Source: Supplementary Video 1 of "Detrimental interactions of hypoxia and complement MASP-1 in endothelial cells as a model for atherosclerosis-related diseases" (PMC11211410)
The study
The authors treat cultured primary human umbilical vein endothelial cells (HUVECs) with CoCl2, a chemical that mimics hypoxia, with recombinant MASP-1 (a serine protease of the complement lectin pathway), or with both, and test whether the two interact in their effects on the cells.

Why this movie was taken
It is the scratch-wound assay. HUVECs were grown to full confluency in 96-well plates, scratched, rinsed once and treated. Five labelled panels: top row, Control, MASP-1 (0.6 µM) and bFGF + EGF (growth factors, 5 and 10 ng/ml, the positive control); bottom row, CoCl2 (400 µM) and CoCl2 + MASP-1. The images are greyscale, taken in an Olympus CM30 Incubation Monitoring System; no fluorescent marker is described. Red lines mark the initial borders of the wound. Images were captured every 20 min; the paper gives a 30 h observation period, but no clock is printed and it is not stated that the movie covers all of it. No scale bar is visible in the frames supplied.

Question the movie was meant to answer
How do the cells behave at and inside the scratch over time, and does this differ between treatments?

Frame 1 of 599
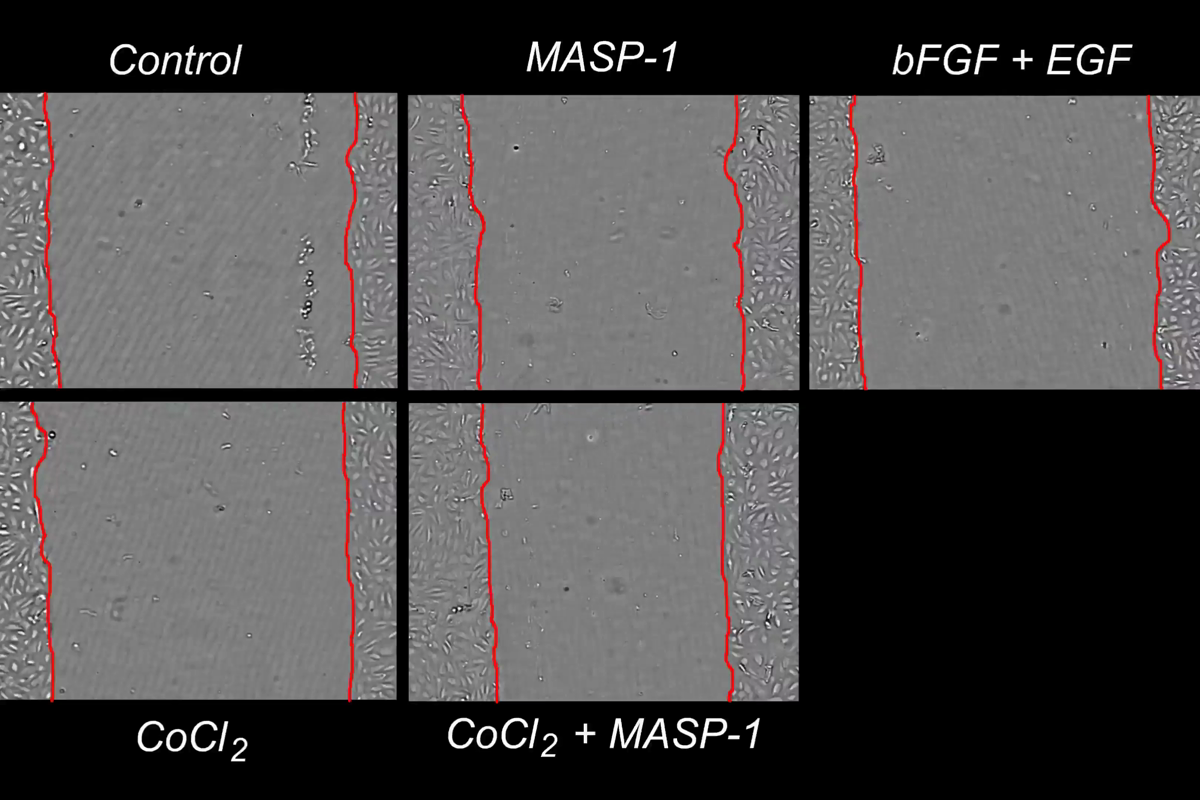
HUVECs normally line a vessel as a single flat sheet, held together by VE-cadherin junctions and anchored to the matrix by integrins. The scratch has removed part of that sheet, so cells at each margin have lost neighbours on one side. In endothelial cultures generally, such cells extend Rac-driven lamellipodia into the free space and pull on the followers behind them, while released contact inhibition can also permit division. The experiment asks how this response changes with CoCl2, which stabilises HIF-1α by blocking its hydroxylation, and with MASP-1, known from other work to activate endothelial cells by cleaving protease-activated receptors. bFGF and EGF provide a strong drive to migrate and proliferate.

At this moment migration has not visibly begun: in all five wells the packed, mostly spindle-shaped to polygonal cells stop at the marked borders, with no obvious sheet advance beyond them. The bare zones hold only scattered remnants; in Control, a broken row of rounded, refractile bodies near one margin is probably cells or fragments the scratch left behind, and whether any are alive will show if they respread. The CoCl2 + MASP-1 gap starts narrowest, so advance from each border is a fairer comparison than remaining gap. No treatment effect is readable yet.

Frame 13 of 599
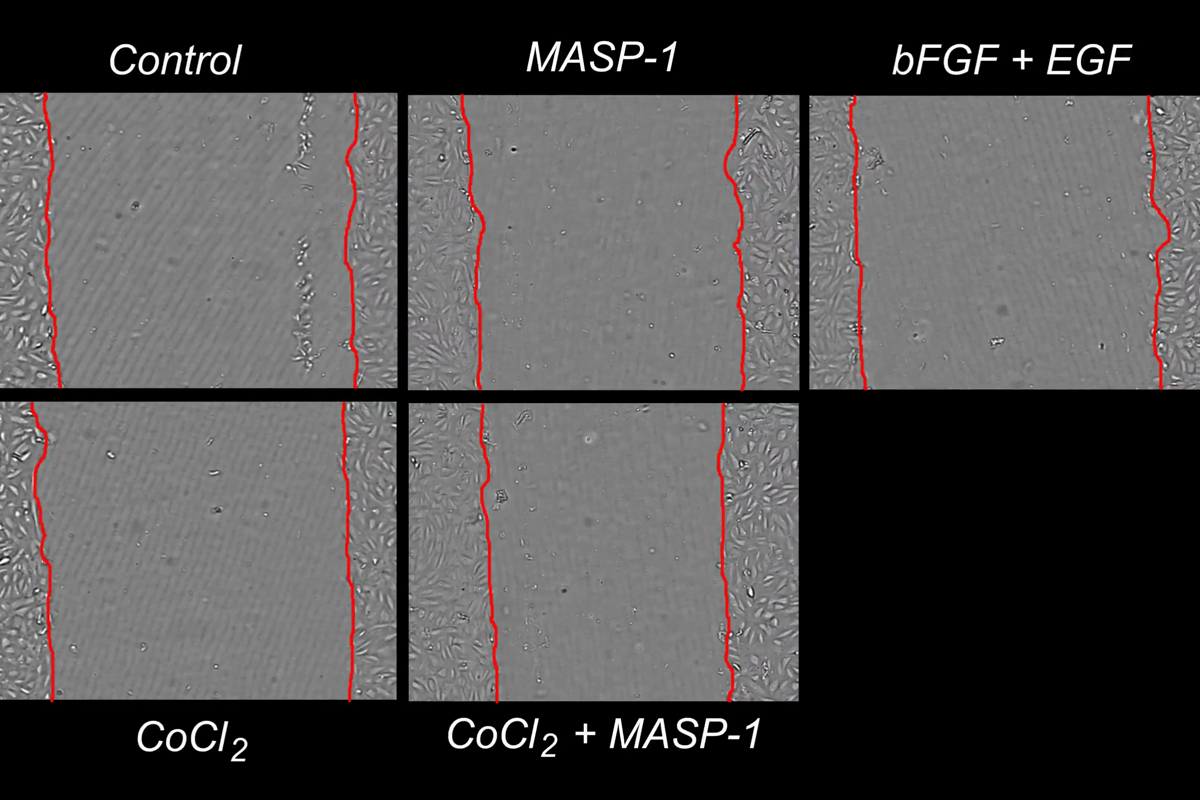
The cells stranded in the Control wound are re-attaching and spreading, which is the first clear activity in the movie. At the start the middle of that row was a chain of round, refractile beads. These have since become irregular and angular, several at its lower end have turned pale and flat, and a cluster below them now sends out short processes. This settles the earlier question: at least some of these remnants are living HUVECs. Integrins probably re-engage the matrix, and actin-driven protrusion then flattens the cell, which lowers its refractility. Because these cells sit ahead of the margin, later filling near them cannot all be credited to sheet migration.

The sheets themselves have not advanced measurably past the borders in any well, including bFGF + EGF. About four new captures have passed, so at 20 min each this interval is about 1.3 h, and margin cells may still be polarising and loosening contacts with their neighbours, though neither can be seen here. No treatment difference is readable yet.

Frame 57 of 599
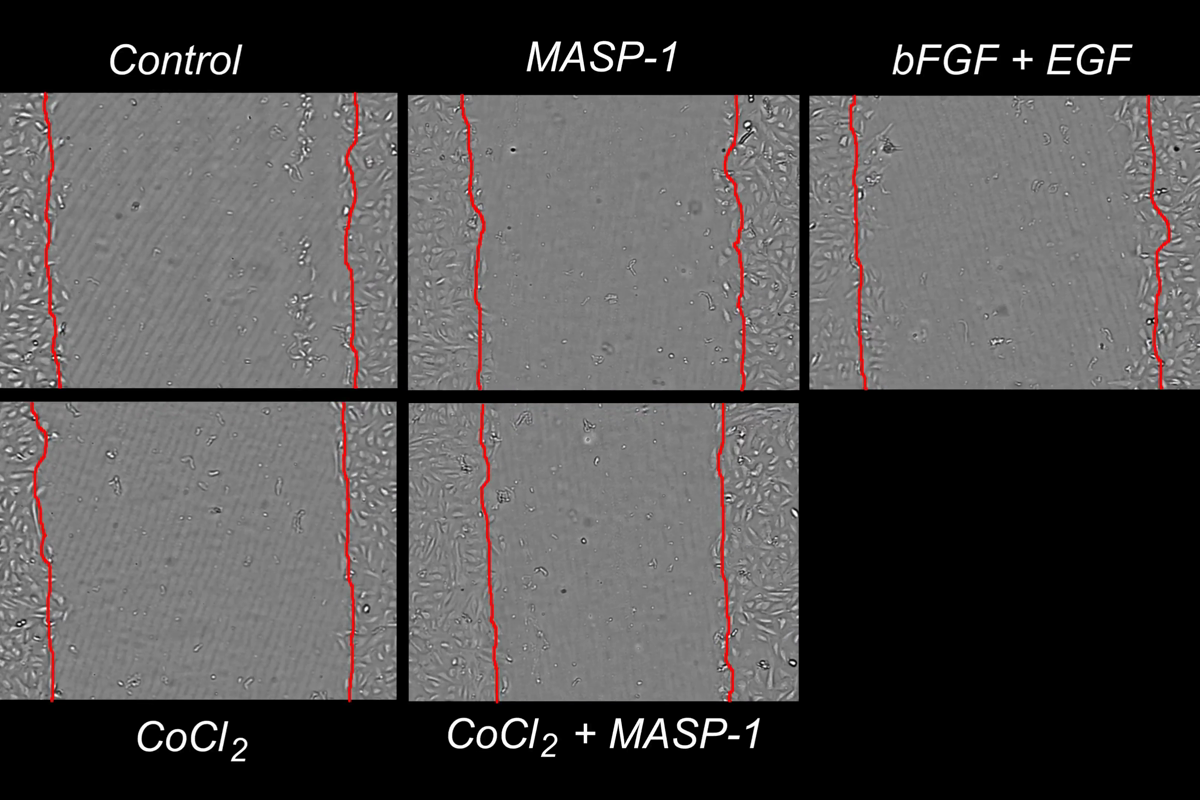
The wound margins are now entering early migration: HUVECs at the free edge are pushing into the bare zone, most clearly with bFGF + EGF. There, cells lie beyond both borders, especially the lower part of one and along most of the other. Control and MASP-1 show a few leading cells over the line, CoCl2 only isolated ones, and CoCl2 + MASP-1 little clear advance. Growth-factor receptor signalling through PI3K and Rac probably speeds protrusion and weakens junctional restraint. At 20 min per capture, nearly 4 h passed here and about 5 h since the start, so crawling is more likely than division to explain the advance. It is too early to rank the other treatments.

The stranded Control row is mixed. Beside the remaining beads, one piece has become a pale, flat spindle like a sheet cell, which supports survival of at least one stranded HUVEC, whereas the upper beads stay round and refractile and may be dead. Similar small pieces appear in other gaps, notably CoCl2, where several arrive abruptly. They are probably detached cells or fragments settling from the medium, and should not count as sheet advance.

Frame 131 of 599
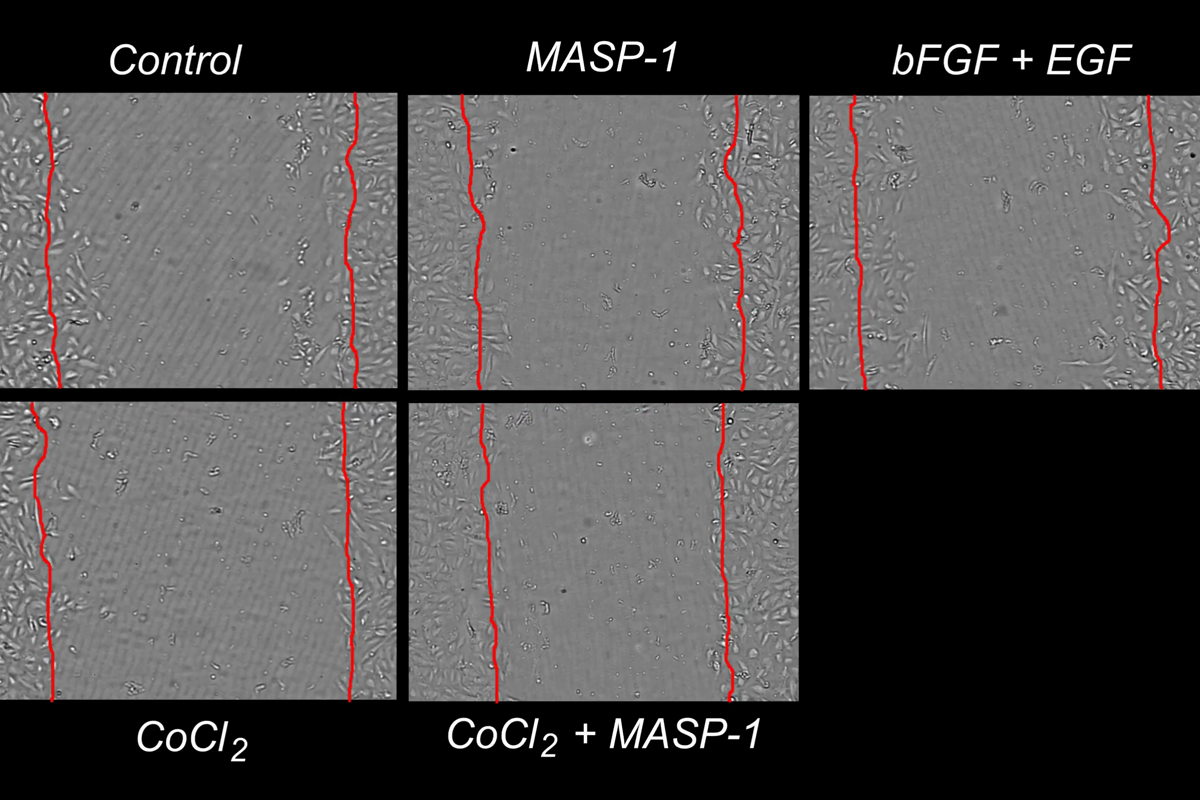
The sheets have moved from first protrusion to sustained migration, and the wells now separate. With bFGF + EGF, HUVECs have advanced as a broad band from both borders, with stretched scouts ahead, so the early lead has held; roughly two fifths of that gap is already occupied. Control follows, at under a third: elongated cells fan out from the lower part of one margin, and at the other they now reach the row of remnants. These leaders lie apart, which suggests loosened cell-cell junctions and strong matrix traction. MASP-1 shows a shallower, patchy advance, so it is not matching the growth factors here.

CoCl2 cells mostly stay near the border, with a few lone spindles beyond it, and CoCl2 + MASP-1 shows only a thin fringe. CoCl2 cells can still crawl, so the deficit is probably in how many cells are recruited, through HIF-1α signalling or cobalt toxicity. One cell ahead of the CoCl2 margin drew in to a tight ball, became a close pair at the same spot one capture later and then two flat cells, so at about 10 h a cobalt-treated HUVEC can still divide. MASP-1 has not visibly rescued migration.

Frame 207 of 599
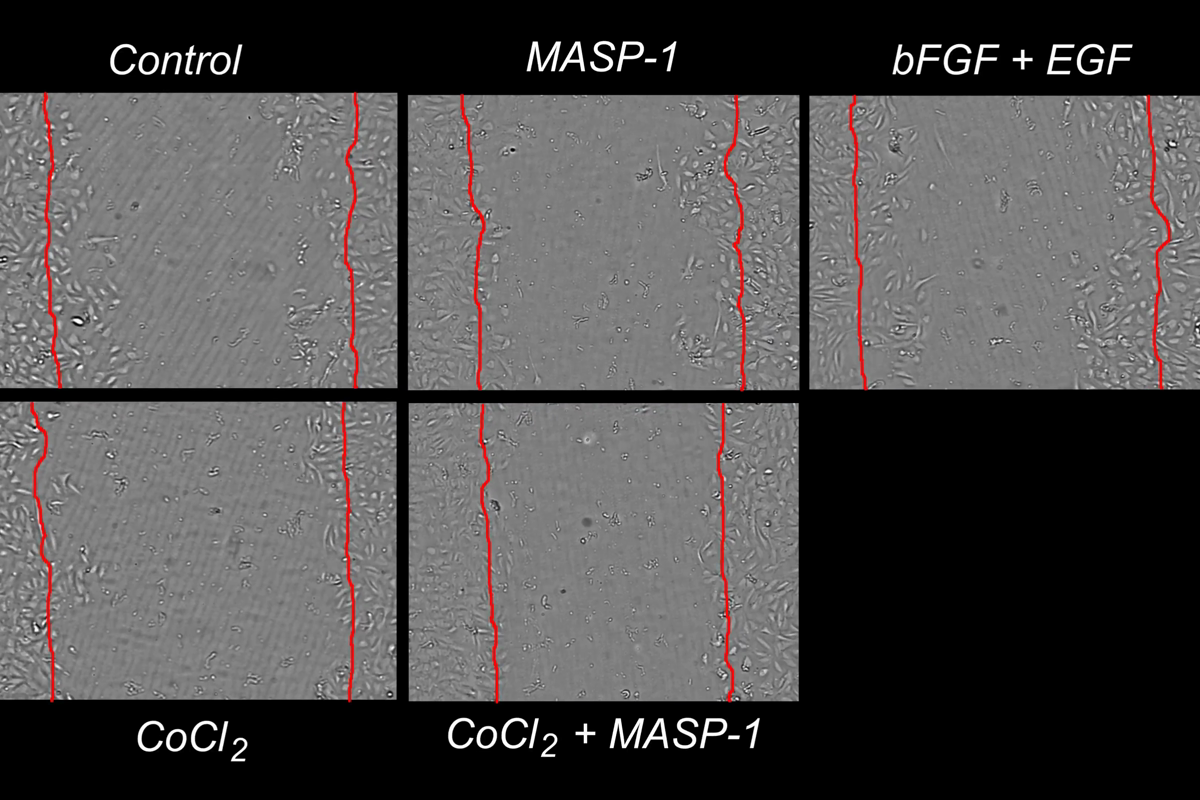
The sheets are still migrating, and the treatment differences are widening. With bFGF + EGF, HUVECs now occupy broad, loosely packed bands beyond both borders. Control leaders have moved a little farther from the lower part of one margin. MASP-1 cells now form substantial lobes at one border, with a long spindle cell ahead, but the opposite side stays shallow. My earlier impression of a generally weak MASP-1 response therefore needs softening: it looks uneven rather than absent.

In Control, cells reaching the stranded material have drawn its scattered lower pieces into a compact tangle. Crawling cells probably adhere to these pieces and pull them along by actomyosin traction, which does not require the pieces to be alive. One bright, rounded cell in the advancing Control group could be entering mitosis or detaching; without daughters, neither is shown.

CoCl2 adds only a few separated cells, and the combination barely advances. Cobalt still appears to limit recruitment from the edge, with no visible rescue by MASP-1.

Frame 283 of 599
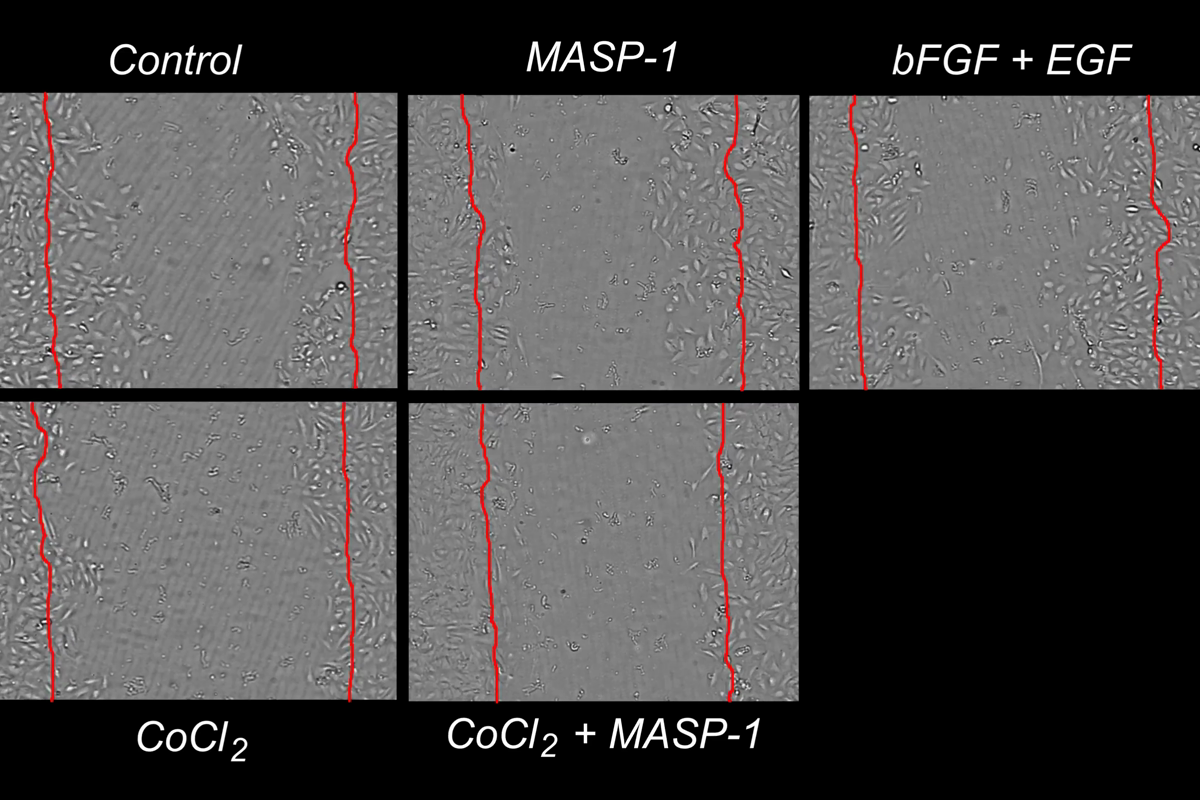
Migration is continuing, more of each margin is now being recruited, and cell division has begun in earnest. In Control, HUVECs along the upper part of one border, previously almost stationary, have joined the lower group, which has itself moved farther in. Cells beyond the edge now form a loose band rather than isolated leaders, probably because departing leaders free the cells behind them to polarise and follow. MASP-1 cells have similarly filled between the earlier lobes along one border, but the opposite side still lags. bFGF + EGF keeps broad advance on both sides, with a long, stretched cell ahead.

In Control, flat cells contract into bright balls, appear one capture later as a close pair at the same place and then flatten. The cell that was rounded at the end of the last interval does exactly this. That is mitotic rounding, cytokinesis and re-spreading, completed within about an hour. Similar sequences appear with bFGF + EGF and occasionally with MASP-1. They were rare before about 18 h, a delay that fits quiescent cells re-entering the cycle once contact inhibition or factor deprivation is relieved.

CoCl2 cells advance modestly from both borders, so recruitment is slowed rather than blocked. The combination adds only a thin fringe, mainly on one side, and neither cobalt well shows a comparable rise in division.

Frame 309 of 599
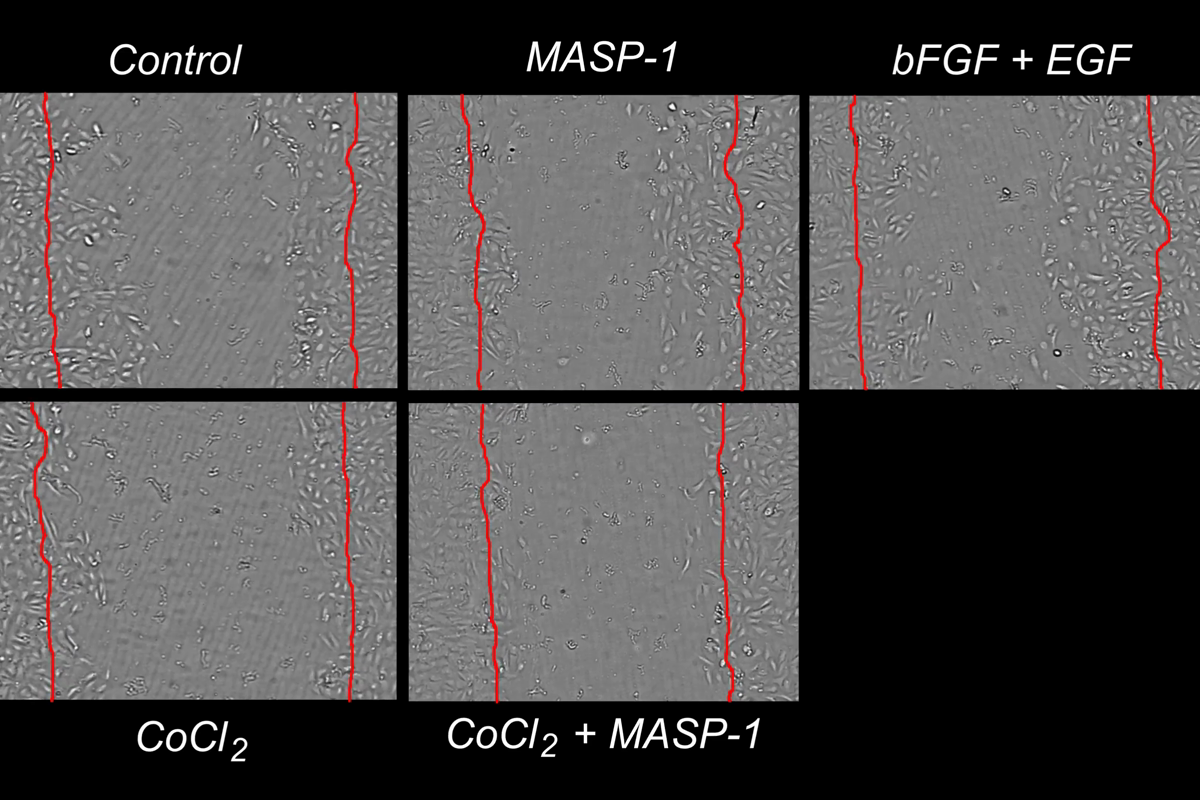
Division, as well as crawling, is supplying cells to the wound. In Control, a leading HUVEC well ahead of the lower margin became a tight, refractile ball, was a close pair at the same spot one capture later, and the two bodies then moved apart and flattened into separate cells over the next hour. This daughter pair can be followed from one parent, so it is a division, placed in open matrix where it directly extends the front. A second cell in the upper group rounds, splits and re-spreads in the same way, which shows that leaders need not stop cycling in order to migrate. At the opposite side the stranded material is packed into a tighter clump, which further supports traction by arriving cells.

With bFGF + EGF, HUVECs beyond one border now form a more continuous band, including its upper stretch, and several cells there also pass through ball and pair stages. MASP-1 cells advance slightly along their more active border, while the other stays shallow, so the response remains lopsided.

CoCl2 cells gain little, mostly as elongated cells near the edge. The combination adds only a few separated cells, with no visible rescue by MASP-1 and no division seen in either cobalt well.

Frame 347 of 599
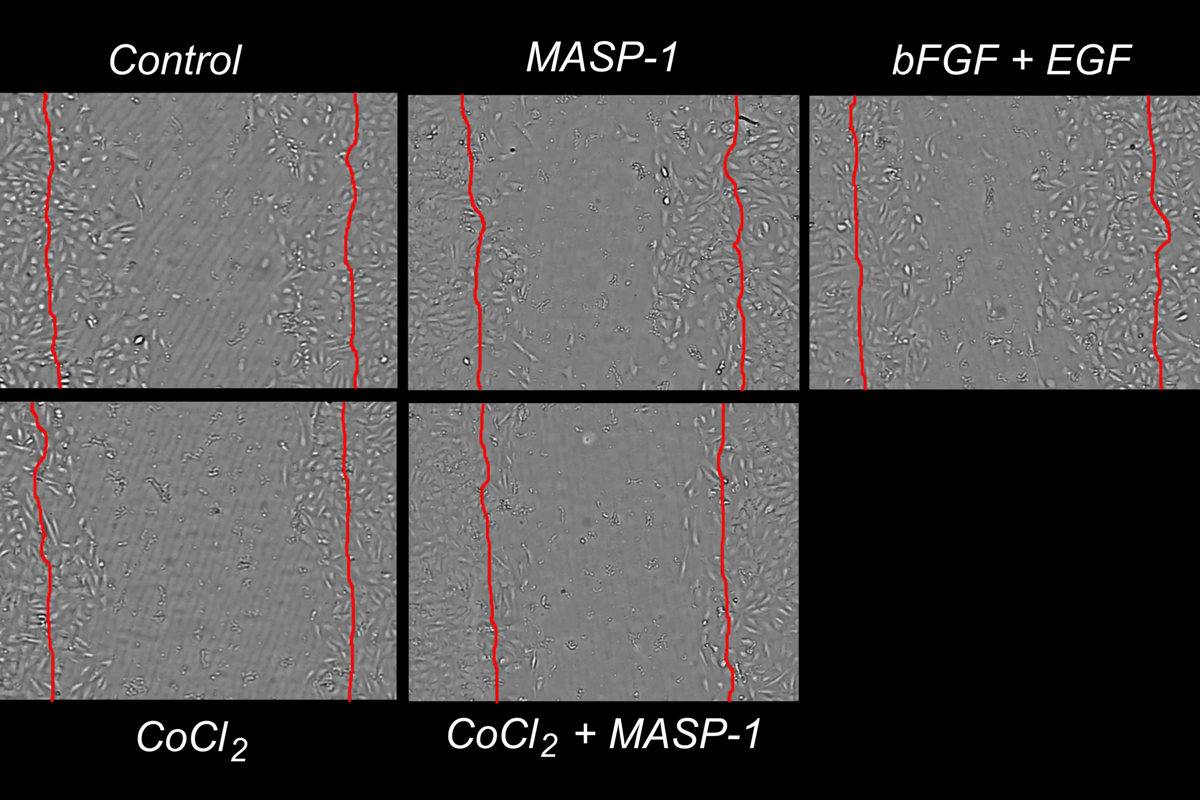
Cell division inside the advancing bands now stands out more than forward movement of the edges. In Control, the bright oval cell in the upper group becomes a close pair at the same spot one capture later and then two slender, flat cells, and similar ball-to-pair sequences occur at other sites in the band. Each lasts one to three captures, as expected for mitotic rounding followed by cytokinesis and integrin-based re-spreading. bFGF + EGF and MASP-1 show the same, so new cells are being added within the bands as well as drawn from the sheets behind.

Migration continues alongside. A slender HUVEC crawls ahead of the upper Control group without close neighbours, as expected where junctional restraint is weak. The packed clump at the opposite side loosens again, so arriving cells probably rearrange this material rather than steadily compact it.

MASP-1 cells thicken their band on the favoured border, with a modest fringe opposite. The bFGF + EGF bands fill in, but the gap remains open. CoCl2 and the combination barely change, and no division is seen in either. Cells in both cobalt sheets also change shape and position less from capture to capture than they did early on, whereas those in the other wells stay as active as before. Cobalt therefore seems to restrain movement and proliferation together; no MASP-1 rescue is visible.

